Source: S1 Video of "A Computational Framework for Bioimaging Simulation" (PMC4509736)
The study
The authors build software that turns the output of spatial cell models into simulated microscope images, including optics, photon counting and detector noise, so that models can be compared with real images. Here the microscope is a laser-scanning confocal (LSCM).

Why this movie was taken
It compares a simulated cell with real cells for a model of ERK in the epidermal growth factor (EGF) signalling pathway. The real cells are rat PC12 cells stably expressing EGFP-tagged ERK2; grey levels report the fluorescence of tagged ERK. The model cell is a hemisphere 20 µm wide and 7 µm high on glass, with up to 100,000 ERK molecules, given EGF as input; its middle region is imaged. The panels are not labelled: the left, with one regular round cell, is most likely the simulation, and the right the real LSCM recording. The time of EGF addition in the real recording, the frame interval and the scale are not given in the main text or printed in the frames.

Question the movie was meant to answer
How is tagged ERK distributed within the cell over time, and how alike are the simulated and real images?

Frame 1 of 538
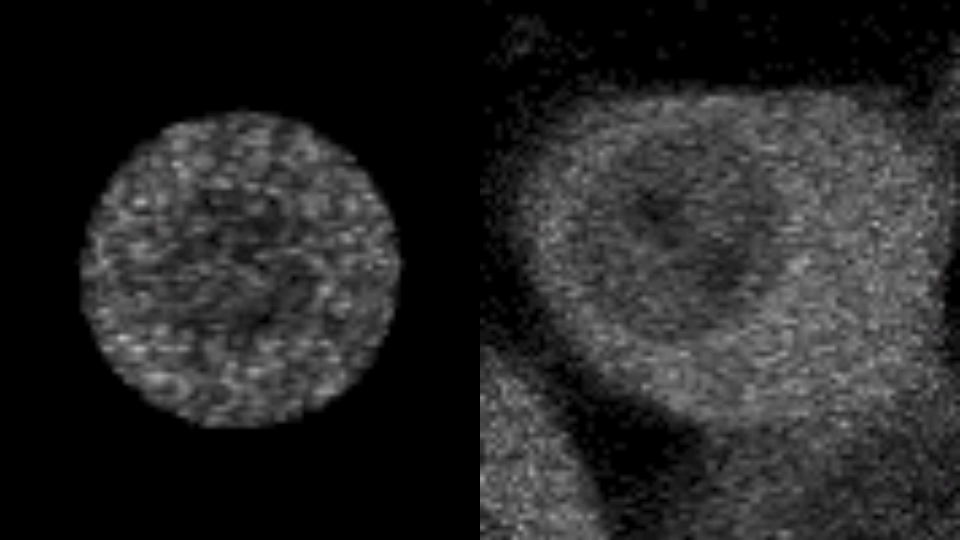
ERK2 sits at the end of the EGF relay: EGF receptor activates Ras, then Raf, then MEK, which phosphorylates ERK on two sites. In resting cells, other work shows that MEK and other partners hold much of the ERK in the cytoplasm. Once phosphorylated, ERK lets go and crosses the nuclear pores to act on transcription factors, and phosphatases then inactivate it so it can return. In PC12 cells EGF is known to cause only transient ERK phosphorylation and nuclear entry [PMC4736105]. The EGFP tag reports where ERK2 is, not whether it is active, so the readout here is the balance between nucleus and cytoplasm.

That balance now favours the cytoplasm, as expected of cells with little ERK signalling, though the time of EGF addition is unknown. In the real PC12 cell, an off-centre round nucleus is about 0.7 times as bright as the surrounding cytoplasm, so some ERK2 is already inside. Two darker patches within it are probably nucleoli, whose dense contents exclude the protein. Neighbouring cells also express tagged ERK2. The presumed model cell shows the same arrangement to much the same depth: a dim central zone, about 0.65 times its surroundings, inside a brighter ring, less obvious only because its grain is stronger. The grain in both cells comes largely from photon counting and should not be read as ERK clusters.

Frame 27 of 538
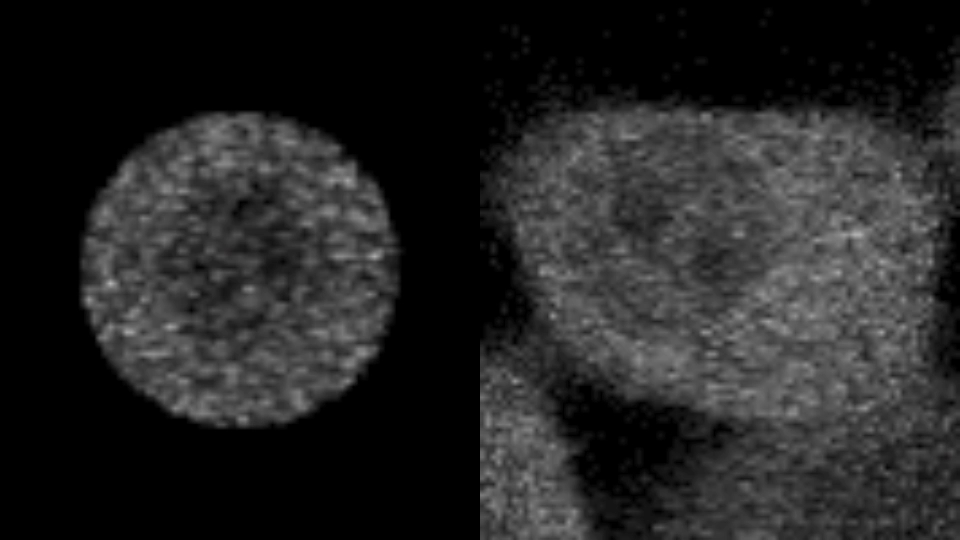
ERK2 still favours the cytoplasm in both cells, so no clear wave of nuclear entry has begun. In the presumed model cell the central zone stays as dim relative to its surroundings as before, and only the grain differs.

In the real PC12 cell, the nucleus held steady through most of the interval, then lost some contrast with the cytoplasm in the newest image. Its border is now softer and the nucleoli are less distinct. A first influx of ERK2 could do this, but the cell's outline changed in the same step, with the upper side flattening and one shoulder spreading outward, and the neighbouring cell's edge shifted too. A change of focus or a small displacement, mixing cytoplasm above or below the nucleus into the optical section, is therefore at least as likely. Adding EGF could have disturbed the dish, but that is a guess. True import should keep brightening the nucleus while the nucleoli remain dark.

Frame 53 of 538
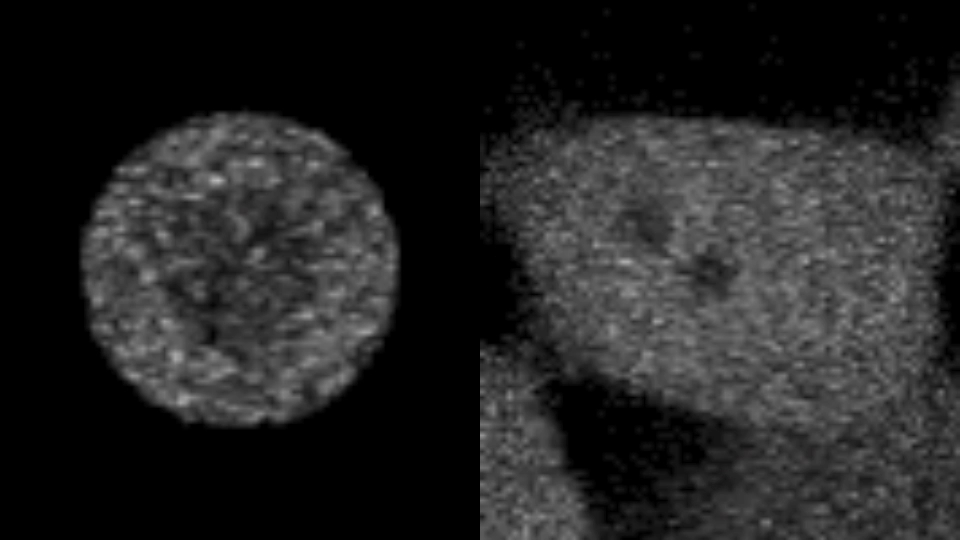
ERK2 has now entered the nucleus of the real PC12 cell. Over two successive new images the nucleoplasm rose to about the level of the cytoplasm and the nuclear border vanished, while the two nucleoli stayed dark and now stand out more sharply. That is the pattern expected of import. A focus shift, which I rated at least as likely in the last note, should have blurred the nucleoli too, so it now looks the weaker explanation, although the cell's outline is still shifting slightly.

The likely cause is EGF reaching the cell: MEK phosphorylates ERK2, which lets go of its cytoplasmic partners. Other work shows that ERK can cross the pores by binding nucleoporins directly. Release alone could even out the two compartments; a nucleus brighter than the cytoplasm would point to retention or active import.

The presumed model cell still has a dim centre, so its ERK has not clearly followed, perhaps because the two time courses are not aligned.

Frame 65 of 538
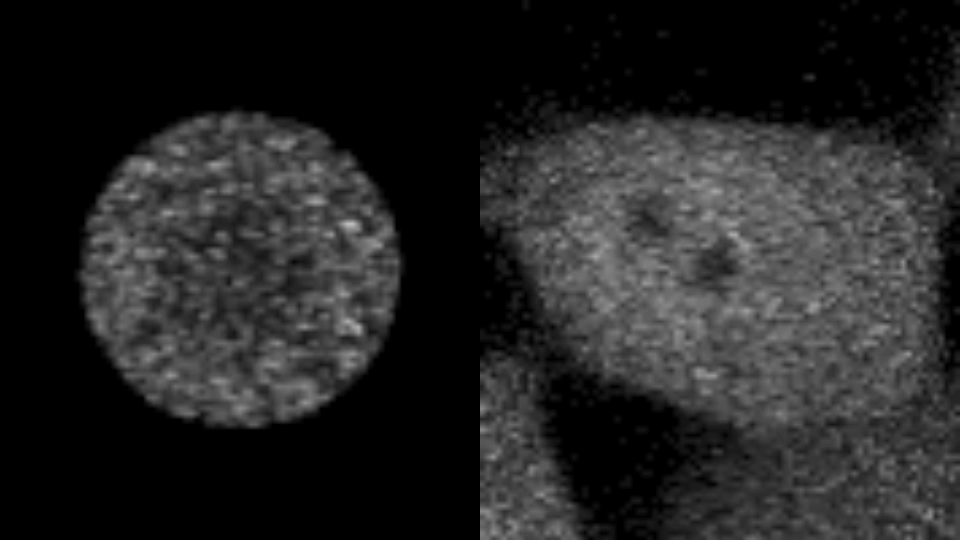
ERK2 in the real PC12 cell has gone past an even distribution and now modestly favours the nucleus. In one new image the nucleoplasm around the two dark nucleoli became a brighter oval, about 1.2 times the cytoplasm. The cytoplasm itself did not dim in this step. Since frame 27, however, the nucleus has gained about 40% while the broad side of the cytoplasm has lost about 8%, and the signal summed over the cell has hardly changed. That fits the existing ERK2 pool moving across the envelope rather than new protein being made.

A second nucleus, probably belonging to the neighbour below, has done the same: it began dimmer than its cytoplasm and is now brighter. A shared stimulus such as EGF would explain both.

Phosphorylated ERK2 is probably being held by nuclear partners, and other work also describes importin-7-assisted entry. I earlier said a brighter nucleus would point to retention or active import, but a small excess is weaker proof than that: organelles take up cytoplasmic volume, so even a freely diffusing protein can look slightly nuclear.

In the presumed model cell, the dim centre persists nearly undiminished. Its border looks softer, but one grainy image cannot separate a first ERK entry from photon noise.

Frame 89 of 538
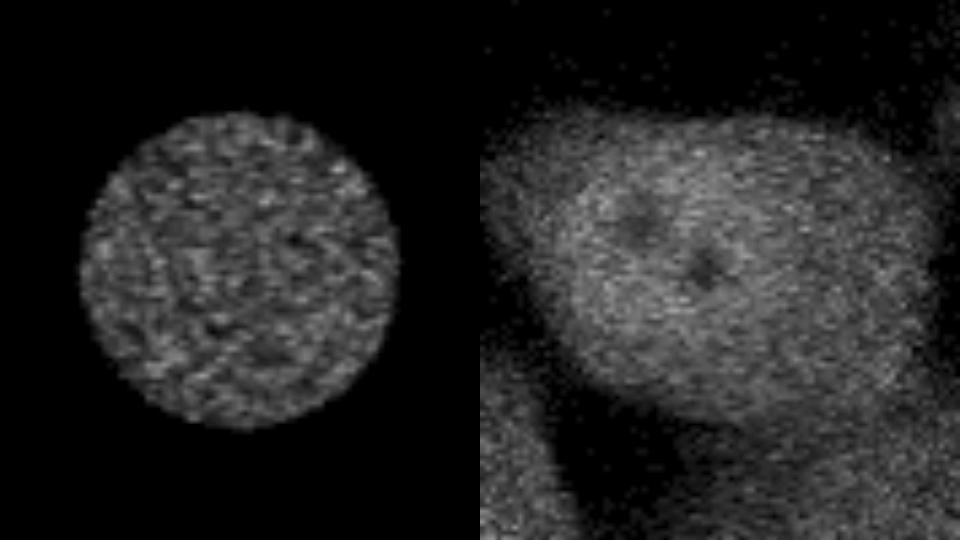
ERK has now entered the nucleus of the presumed model cell too. Its dim centre faded over two successive new images, from about 0.7 to 0.9 and then to the same level as the surrounding cytoplasm. Because the loss persists through two fresh patterns of grain, photon noise no longer explains it; the softened border I noted last time may have been the start of entry or only grain. In the model, EGF has presumably driven enough phosphorylation to free ERK from its cytoplasmic hold.

The real PC12 cell is a step ahead: its nucleoplasm now stands out more clearly as a bright zone around the nucleoli, nearly 1.4 times the cytoplasm, and the cytoplasm is dimmer, especially on the side away from the nucleus. A growing excess strengthens the case for nuclear retention or assisted import, since release and diffusion alone should level off. One nucleolus looks blurrier, so a slight focus or shape change may contribute. The model so far shows equalization, without this nuclear excess.

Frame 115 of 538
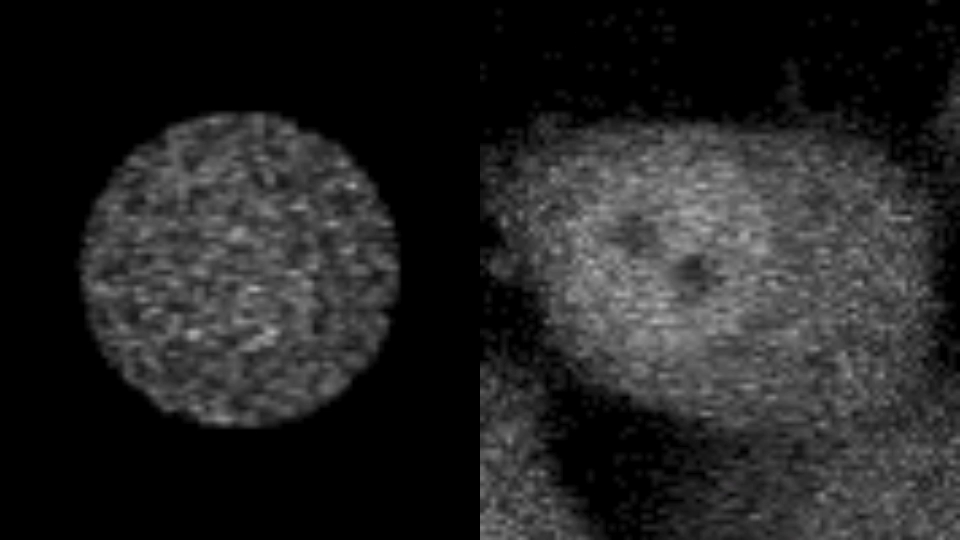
ERK in the presumed model cell has passed from an even spread to a nuclear excess. The first new image was still nearly uniform, but in the newest one a broad central zone is about a fifth to a quarter brighter than the rim, several times what the grain alone would give. The cell's fixed shape cannot explain this, since the same centre began dim. The model probably includes faster import than export or some nuclear holding of phosphorylated ERK.

The real PC12 cell holds the excess it has gained rather than adding clearly to it: the nucleus is a distinct bright oval at about 1.4 times the cytoplasm in both new images, with a clear border on the broad side. Import and export are probably close to balance for the moment, with nuclear partners retaining phosphorylated ERK2. The two nucleoli trade sharpness between images, so the nucleus or focal plane is shifting slightly, but the excess survives both views. There is no sign yet of ERK2 returning to the cytoplasm.

A faint projection also appears above the cell's upper edge, possibly EGF-driven membrane ruffling.

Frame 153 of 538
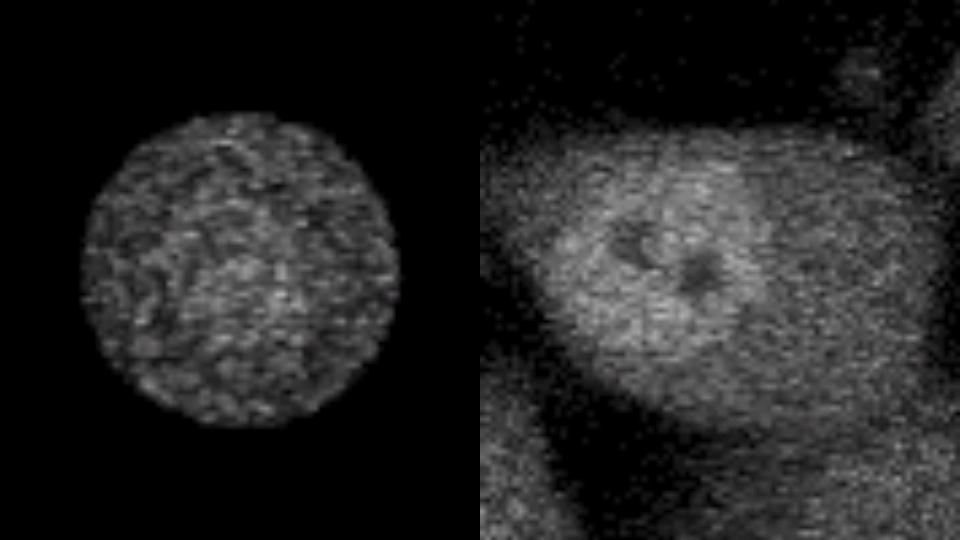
ERK is accumulating further in both nuclei. In the real PC12 cell the bright oval around the nucleoli strengthens a little through three new images, to about 1.5 times the cytoplasm, and ends with its sharpest border yet against a dimmer, even cytoplasm. Bleaching would dim both compartments, so this opposite shift fits continued net import. Organelles excluding ERK2 from part of the cytoplasm now look less sufficient as the sole explanation, and nuclear binding or assisted import more likely. The nucleus of the neighbour below also remains much brighter than its cytoplasm, so this is not peculiar to one cell.

The presumed model cell's central excess keeps growing through three fresh patterns of grain, to about 1.4–1.45 times the rim. That is close to the real cell's enrichment; it looks less distinct mainly because the grain is stronger and there are no nucleoli to mark the nucleus. In the model, phosphorylated ERK is presumably still entering faster than it leaves. Neither cell shows ERK leaving the nucleus.

The faint projection has shifted along the upper edge and now appears as a separate patch, so it may be a neighbour's process rather than the ruffle I suggested.

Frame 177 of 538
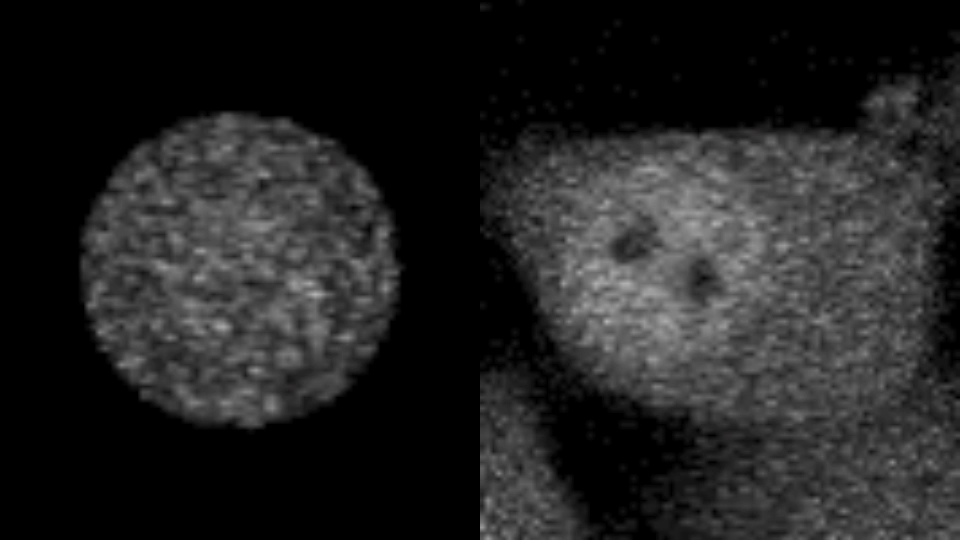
ERK2 stays concentrated in the nucleus of the real PC12 cell. The excess dips slightly in the first new image, then returns in the second to about 1.5 times the cytoplasm, with both nucleoli crisp and dark. The dip came while one nucleolus was blurred, so a small focus or shape change explains it better than a real exit that reversed at once. Holding near a maximum suggests that import and export now balance: MEK is probably still rephosphorylating ERK2 in the cytoplasm as fast as phosphatases inactivate it, and nuclear partners keep it in place. In fibroblasts, photobleaching showed that tagged ERK2 goes on exchanging across the envelope during such a plateau, faster than at rest [PMC2585810], so a steady picture need not mean a static pool.

The presumed model cell's central excess is a little weaker in both new images, about 1.3 times the rim. This may be the start of a decline, with dephosphorylation gaining on phosphorylation, though the drop is only slightly larger than the grain allows.

The separate patch has moved along to the cell's upper corner and now touches it.

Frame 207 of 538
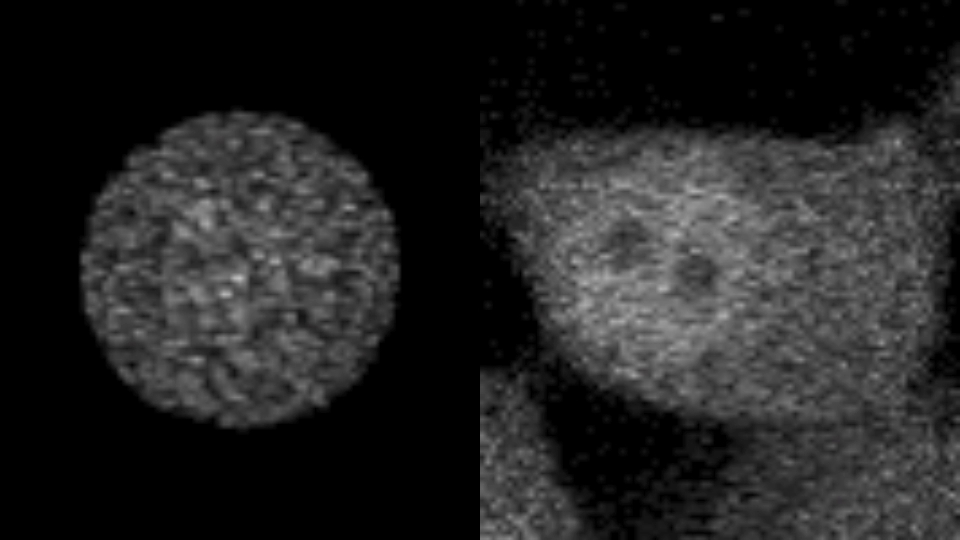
ERK2 remains strongly concentrated in the nucleus of the real PC12 cell, extending the plateau. In the first new image the nucleoplasm is still about 1.5 times the cytoplasm. In the second it is nearer 1.4, but one nucleolus has also become paler and blurred, so a tilted or shifted section could mix in material from above or below. Import and export still look close to balance: MEK is probably rephosphorylating enough ERK2 to offset phosphatases, or nuclear partners release it slowly. A slow decline remains possible.

The presumed model cell also keeps a clear central excess, about 1.3 times the rim, through two fresh patterns of grain. It stays below its earlier high, so the small decline I suggested last time has held, but it has not gone further. The model's ERK may likewise be near balance.

The patch near the upper edge now merges with the cell's corner. This revives a ruffle or protrusion of this cell as an explanation, though contact with a neighbour's process would look similar.

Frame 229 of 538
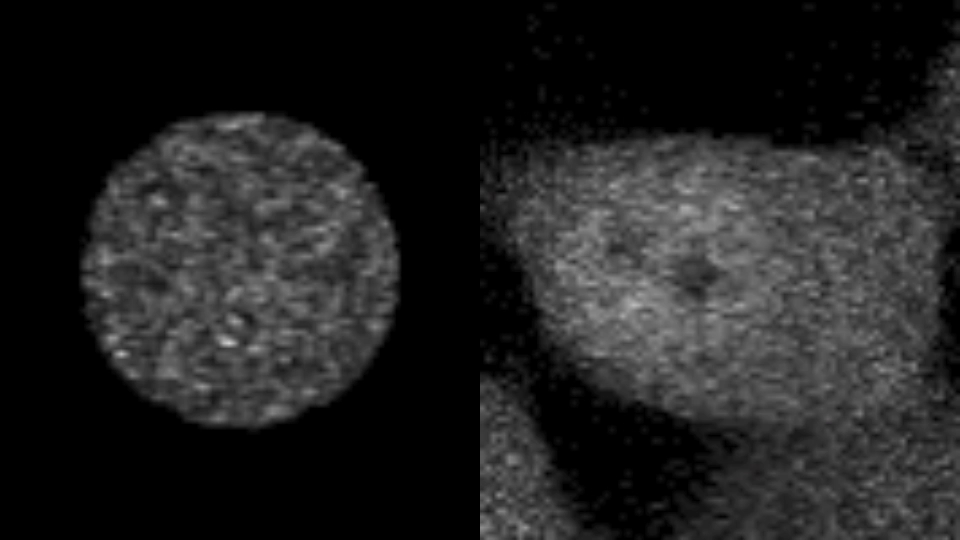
ERK is leaving the nucleus of the presumed model cell. Its central excess drops from about 1.3 to 1.1 times the rim and stays there through two fresh patterns of grain, so the centre is now only slightly brighter than its surroundings. In the model, dephosphorylation has presumably overtaken phosphorylation, so export exceeds import. A return of the dim centre would show that cytoplasmic binding has been restored.

ERK2 in the real PC12 cell is starting the same way and is behind. The nucleoplasm is still about 1.45 times the cytoplasm at first, then falls to about 1.35 and its border softens on the broad side. One nucleolus stays dark while the other is faint, so a tilted section may contribute, but the dimming of the nucleoplasm itself makes slow net export more likely than continued balance. Nuclear partners or residual MEK activity may be delaying the return.

The cell's upper corner has rounded off and separated from the neighbouring patch, favouring a brief contact with a neighbour or a retracted protrusion.

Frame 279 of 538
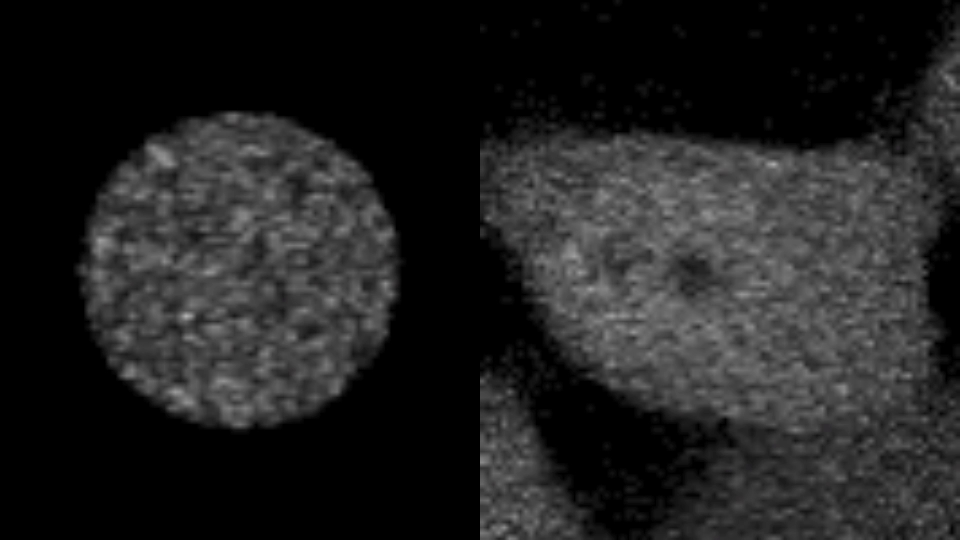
ERK2 is leaving the nucleus of the real PC12 cell, so the slow net export I favoured last time is now well supported. The nuclear excess falls from about 1.35 to 1.15 times the cytoplasm over four new images, unevenly, and in the newest the nucleoplasm stands out only faintly. One nucleolus remains dark throughout, so defocus alone is a poor explanation, and bleaching would not even out the compartments. The neighbour's nucleus fades over the same images, as expected if both cells' EGF response is ending. Phosphatases have probably outpaced MEK, freeing ERK2 from nuclear partners. In fibroblasts treated with a MEK inhibitor at the plateau, such exit was attributed to reversible facilitated diffusion rather than carriage by MEK [PMC2585810]. Full recovery still requires cytoplasmic anchoring, which would make the nucleus dim again; that has not happened.

The presumed model cell keeps a slight central excess of about a tenth in the first three new images and loses it in the newest, which is even. Its exit therefore continues, slowly, with no dim centre yet.

The real cell also extends its corner nearest the nucleus and draws in its far side, probably through actin-driven remodelling; whether EGF causes this is unknown.

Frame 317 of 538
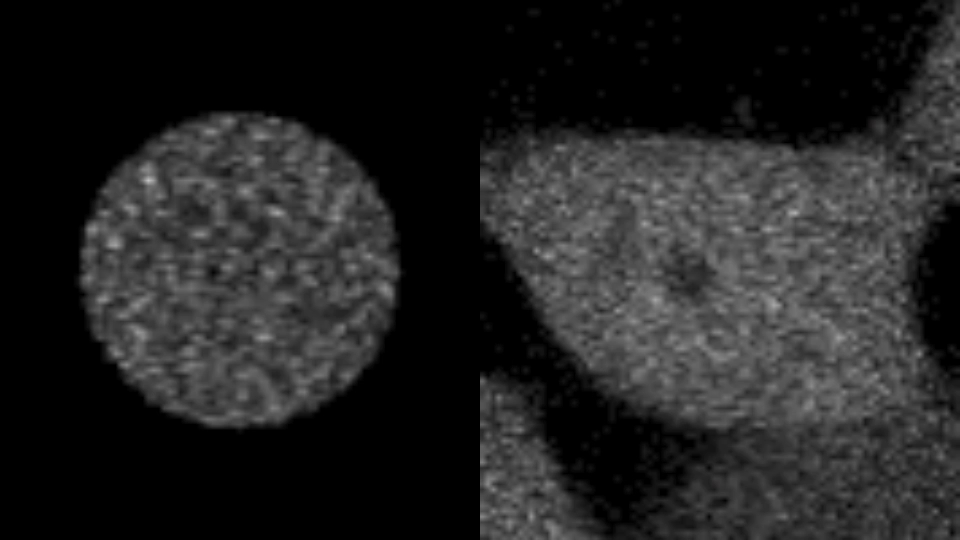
ERK2 has lost nearly all its remaining nuclear excess in the real PC12 cell. A faint advantage of about a tenth is still just discernible around the nucleoli in the first new image. In the next two the nucleoplasm merges with the broad side of the cytoplasm, leaving no nuclear border, while one nucleolus stays dark. The other becomes paler and elongated, so the section or nucleus has probably shifted slightly.

If frames are evenly spaced, this return is roughly two to three times slower than entry: the climb from an even spread to the plateau took some 40–50 frames, the descent about 100. Export probably tracks a gradual fall in phosphorylated ERK2, with residual MEK activity and nuclear binding prolonging its stay. An even spread suggests that nuclear retention has weakened, but cytoplasmic anchoring by MEK and other partners does not yet dominate.

The presumed model cell is even in the first two new images. The newest hints at a slightly dimmer middle, possibly the start of renewed cytoplasmic holding, but one noisy image cannot establish it.

The real cell's far side has also become more concave, consistent with continued edge retraction.

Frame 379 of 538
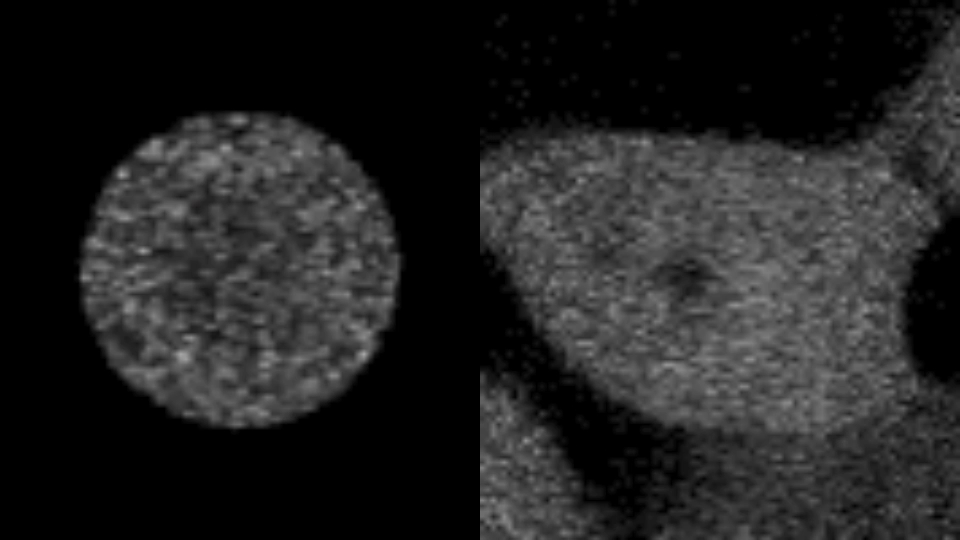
ERK is moving back under cytoplasmic hold in the presumed model cell, so the dimmer middle I treated as provisional was probably the start of a real return. The first two new images are ambiguous, but a dim centre then persists through three fresh patterns of grain and is clearest in the newest. Photon noise would not keep recreating it. In the model, falling phosphorylation has presumably let ERK rebind its cytoplasmic partners, closing the cycle of entry and exit.

ERK2 in the real PC12 cell may be starting the same step. It stays nearly even through most of the interval, then the region around the nucleoli looks slightly dimmer than the broad side in the newest image. MEK shuttling, which in other work combines cytoplasmic binding with nuclear export, could produce this. However, the difference is small, no clear nuclear border has returned, and one nucleolus is very faint, so a shifted section could contribute. The cell's far edge also draws further inward, continuing its reshaping.

